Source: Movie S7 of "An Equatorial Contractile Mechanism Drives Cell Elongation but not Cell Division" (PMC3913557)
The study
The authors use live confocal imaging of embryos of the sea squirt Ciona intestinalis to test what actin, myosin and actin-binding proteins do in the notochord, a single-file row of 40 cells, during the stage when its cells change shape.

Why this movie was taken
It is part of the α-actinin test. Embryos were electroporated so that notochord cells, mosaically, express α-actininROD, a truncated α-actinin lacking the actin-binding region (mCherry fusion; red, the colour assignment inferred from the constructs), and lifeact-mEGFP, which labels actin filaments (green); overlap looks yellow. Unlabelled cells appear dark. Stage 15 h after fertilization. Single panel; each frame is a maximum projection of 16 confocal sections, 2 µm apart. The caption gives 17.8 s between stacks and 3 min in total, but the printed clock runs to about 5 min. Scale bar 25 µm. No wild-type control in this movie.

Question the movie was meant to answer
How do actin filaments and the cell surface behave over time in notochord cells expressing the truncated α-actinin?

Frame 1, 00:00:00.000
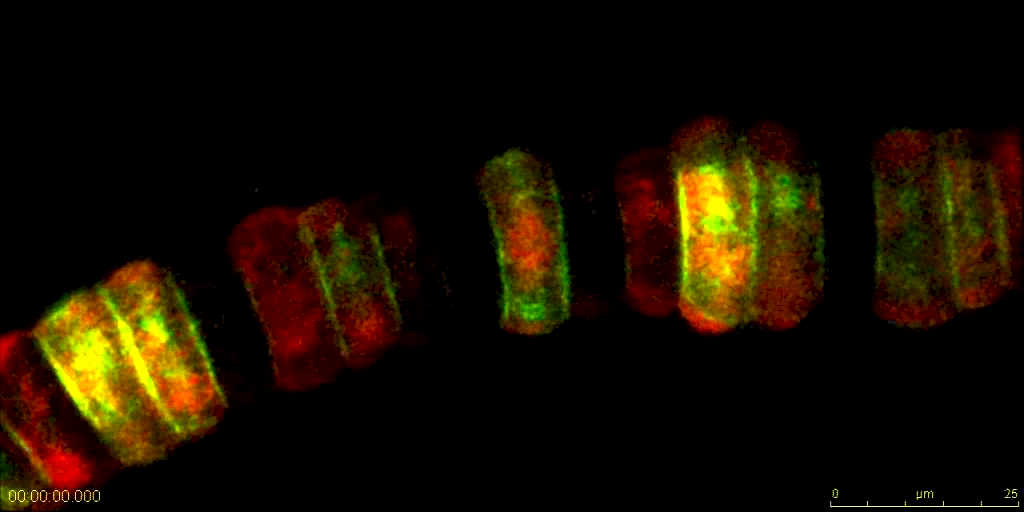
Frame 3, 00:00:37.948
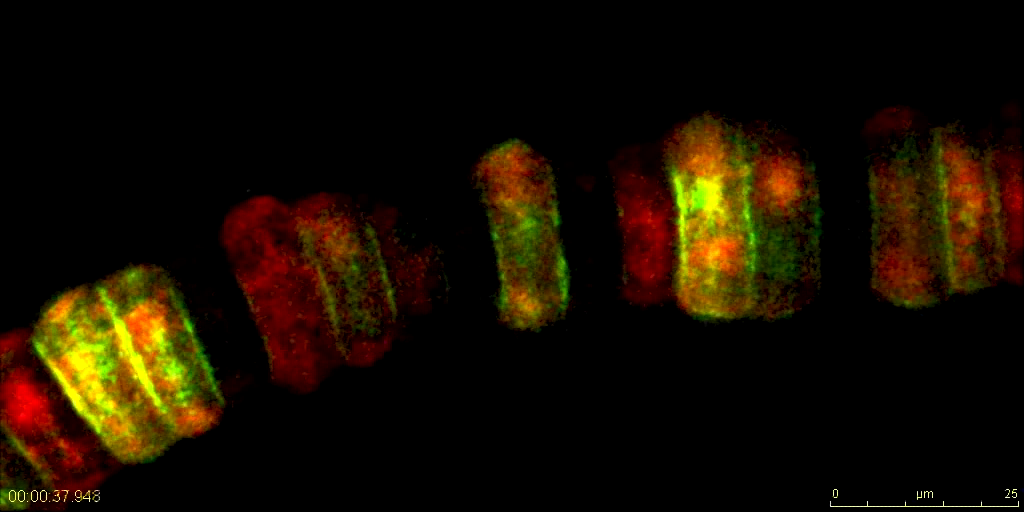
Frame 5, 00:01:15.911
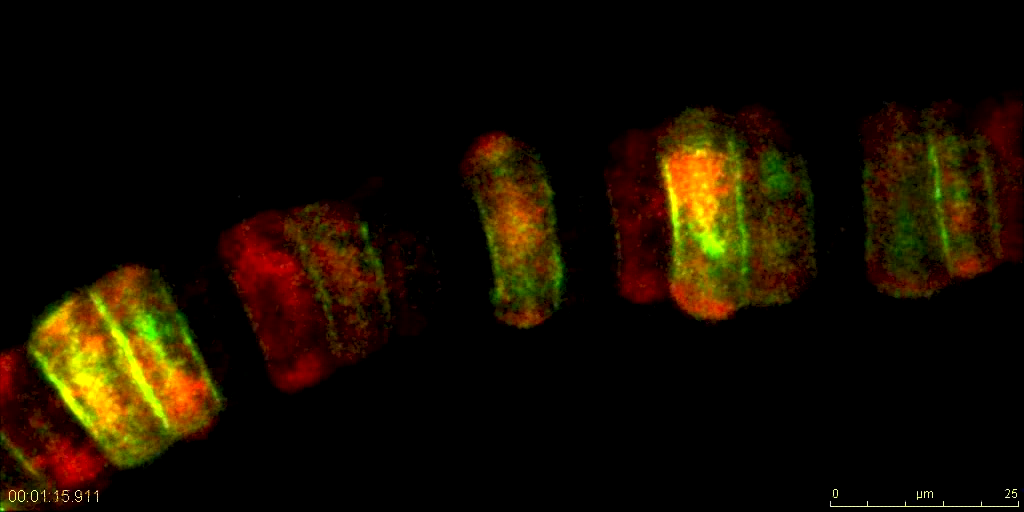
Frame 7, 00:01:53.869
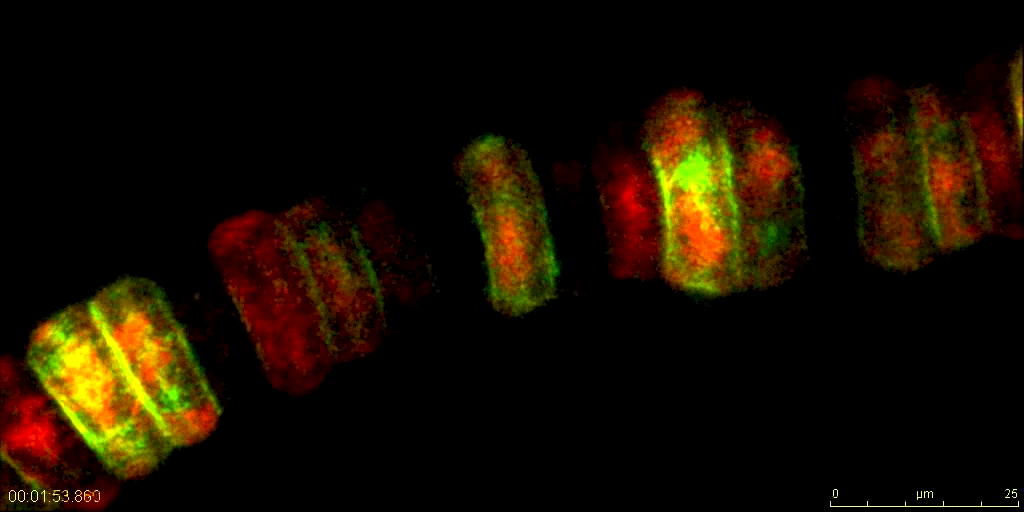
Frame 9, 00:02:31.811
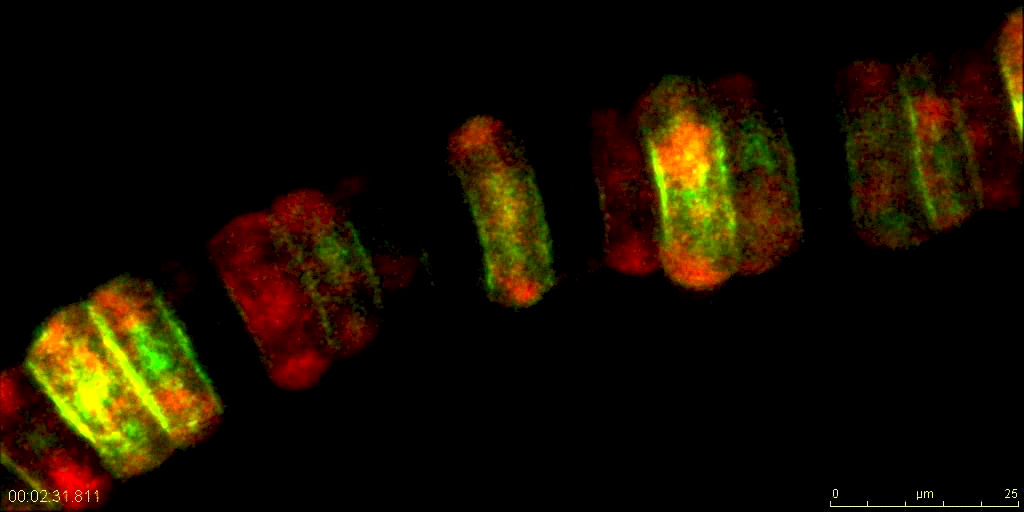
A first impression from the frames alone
Cells with different modes and expression levels share a rhythm of roughly 65 to 77 s. Seen: the brightest cell cycles at about 69 s, its partner at about 77 s, the isolated cell at about 65 s and the low-lifeact cell at about 70 s. The pair beyond the partner also recurs every three to four stacks: rod spots in one cell near frames 2-3, 6, 9-10, 13-14 and 17, and upper caps in the other near 3, 6-7, 10 and 13-14. Phases differ, so a global focus or illumination cycle does not explain it. Inference: the period is probably set by cortical chemistry or bleb rebuilding time rather than construct level or mode. It could be normal notochord physiology before ring formation or a product of weak crosslinking. A period of three to four samples is close enough to the sampling limit to make aliasing a real concern.

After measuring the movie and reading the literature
Notochord cell surfaces pulse about every 70 seconds
In one movie of sea squirt notochord cells carrying a crippled α-actinin, patches of labelled protein come and go about every 66 to 76 seconds in eight of ten cells, each cell on its own timing, but there is no same-age control and the imaging is too slow to rule out a faster beat.

What is missing comes first. No same-age control without the rod exists among these movies, frames are 19 s apart, and there is one embryo. So cause cannot be tested, and a 26 s beat would look identical.

What is seen is a rhythm. In a 15 h Ciona embryo whose notochord cells express α-actinin lacking its actin-binding head, red patches on cell faces and caps recur every three to four stacks. After registration, 9 of 10 cells beat shuffled frames, and 8 of 10 have periods of 66-76 s, including all six cells the first reader named. Its numbers hold: 69.0, 75.9, 66.0 and 71.6 s against 69, 77, 65 and about 70. Two cells do not fit: the brightest in the field (89 s, weak) and one that is not significant. Against autocorrelated noise the evidence thins to the six named cells, and with strong autocorrelation to four.

The beat belongs to cells rather than to the microscope. In 9 of 10 cells, parts of one cell run more than 120 degrees apart, cell totals have scattered phases, and removing the shared intensity change leaves the same eight cells significant. "Shared rhythm" should read "similar periods": one exact period fits poorly (p 0.015).

Cell edges move at the same period at 9 of 12 ends in the named cells, two of which may be threshold effects. Red and green are coherent but roughly opposed in those cells. This suits repeated blebbing, with cytosol filling a bulge and actin following, but edge and cap brightness do not correlate consistently, so the link stays inference. Period does not follow expression; ten cells cannot show independence.

Did the rod do it? Normal cells at this age bleb 0.46 times a minute and take about three minutes to retract, slower than one recurrence per 72 s. The paper already reports more bleb movement in this movie, without a rate. The rhythm is absent in 4 of 4 lifeact-only cells at 17 h, where a 20% rhythm would have been found in 3 of 4, and in 6 of 6 myosin-labelled cells. It is also absent in 3 of 3 older rod cells, but there the test found an injected rhythm in only 1 of 3. Nomarski frames every 3.5 s show neither a 70 s nor a 26 s peak. All differ in stage, probe or construct.

Cortical pulses of 60-200 s are common, with cell-autonomous waves near 80 s in mouse embryos, and the ascidian notochord ring detaches episodically at 0.35/min. The new part is a measured interval and cell-by-cell timing, within a known family. Single-plane imaging at 1-2 s of rod and same-age control cells would decide.

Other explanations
1. Global focus, illumination or drift: 8 of 10 cells keep the rhythm after the shared change is removed; 9 of 10 have opposed phases inside one cell; registration residual peaks at 195 s. Against this: mean total has a weak 73 s component. <3%.
2. Irregular blebbing that looks periodic in a short series: excluded by shuffling in 9 of 10 and by mild autocorrelation in 6 of 10; 6 of 10 cells remain compatible under the 0.6 null. About 12%.
3. Aliased faster rhythm: not testable here. S2 at 3.5 s has no 26 s peak but is 20 h-type tissue without rod. About 10%.
4. Normal physiology before ring formation: 15 hpf wild-type rate is 0.46 bleb/min per cell, about 130 s between blebs, slower than a 72 s recurrence at one site, but scored on lifeact contours. S1 shows 0 of 4 cells, two hours older. About 35%.
5. Rotating bleb: phase shifts along cells fit, but up/down direction power is near balanced (0.38-0.74, a check, normalised data). About 15%.
6. A signal synchronising cells: scattered phases (order 0.30) and unequal periods are against; neighbour coupling untested. About 8%.
(Rivals 4 and 5 can be true together with the best explanation.)

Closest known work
Nearest: PMC3913557 (source, opened): same cells and construct; more blebs reported in this movie. New here: the recurrence interval, its regularity and the cell-by-cell timing.
PMC13042197 (2026 preprint, opened by passages): ascidian notochord; basal actomyosin detaches and contracts inward at 0.35/min, 16-18 hpf; weakening ERM or matrix gives blebs after detachment. Same tissue and cyclic basal cortex; slower (about 170 s), later, no α-actinin.
PMC8982894 (opened by passages): mouse embryo periodic cortical waves, 150 down to 80 s, cell-autonomous, period independent of cell size; cites pulses of 60-200 s. Same time range and autonomy; other animal, contraction waves.
PMC4612727 (opened by passages): Ciona notochord rings; complex cortical oscillations after long blebbistatin; no period in passages read.
PMC4632591 (abstract only): calls blebbing an oscillatory form of dynamics.

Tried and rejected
Global artefact (rejected). One exactly shared period (disfavoured, p 0.015). Consistent travelling direction (not found). Period tracking expression (no correlation, low power). Repeat in S1, S5, S8, S2 (not found; S8 lacks power). The 104-140 s peaks in the 10-frame movies sit where quadratic detrending of noise would put them and are not read as rhythms. Half-cell opposition from normalised profiles (discarded as forced). Lifeact as independent readout (2 of 10 cells). Eight literature searches found no report of this rhythm; the index covers titles and abstracts only.

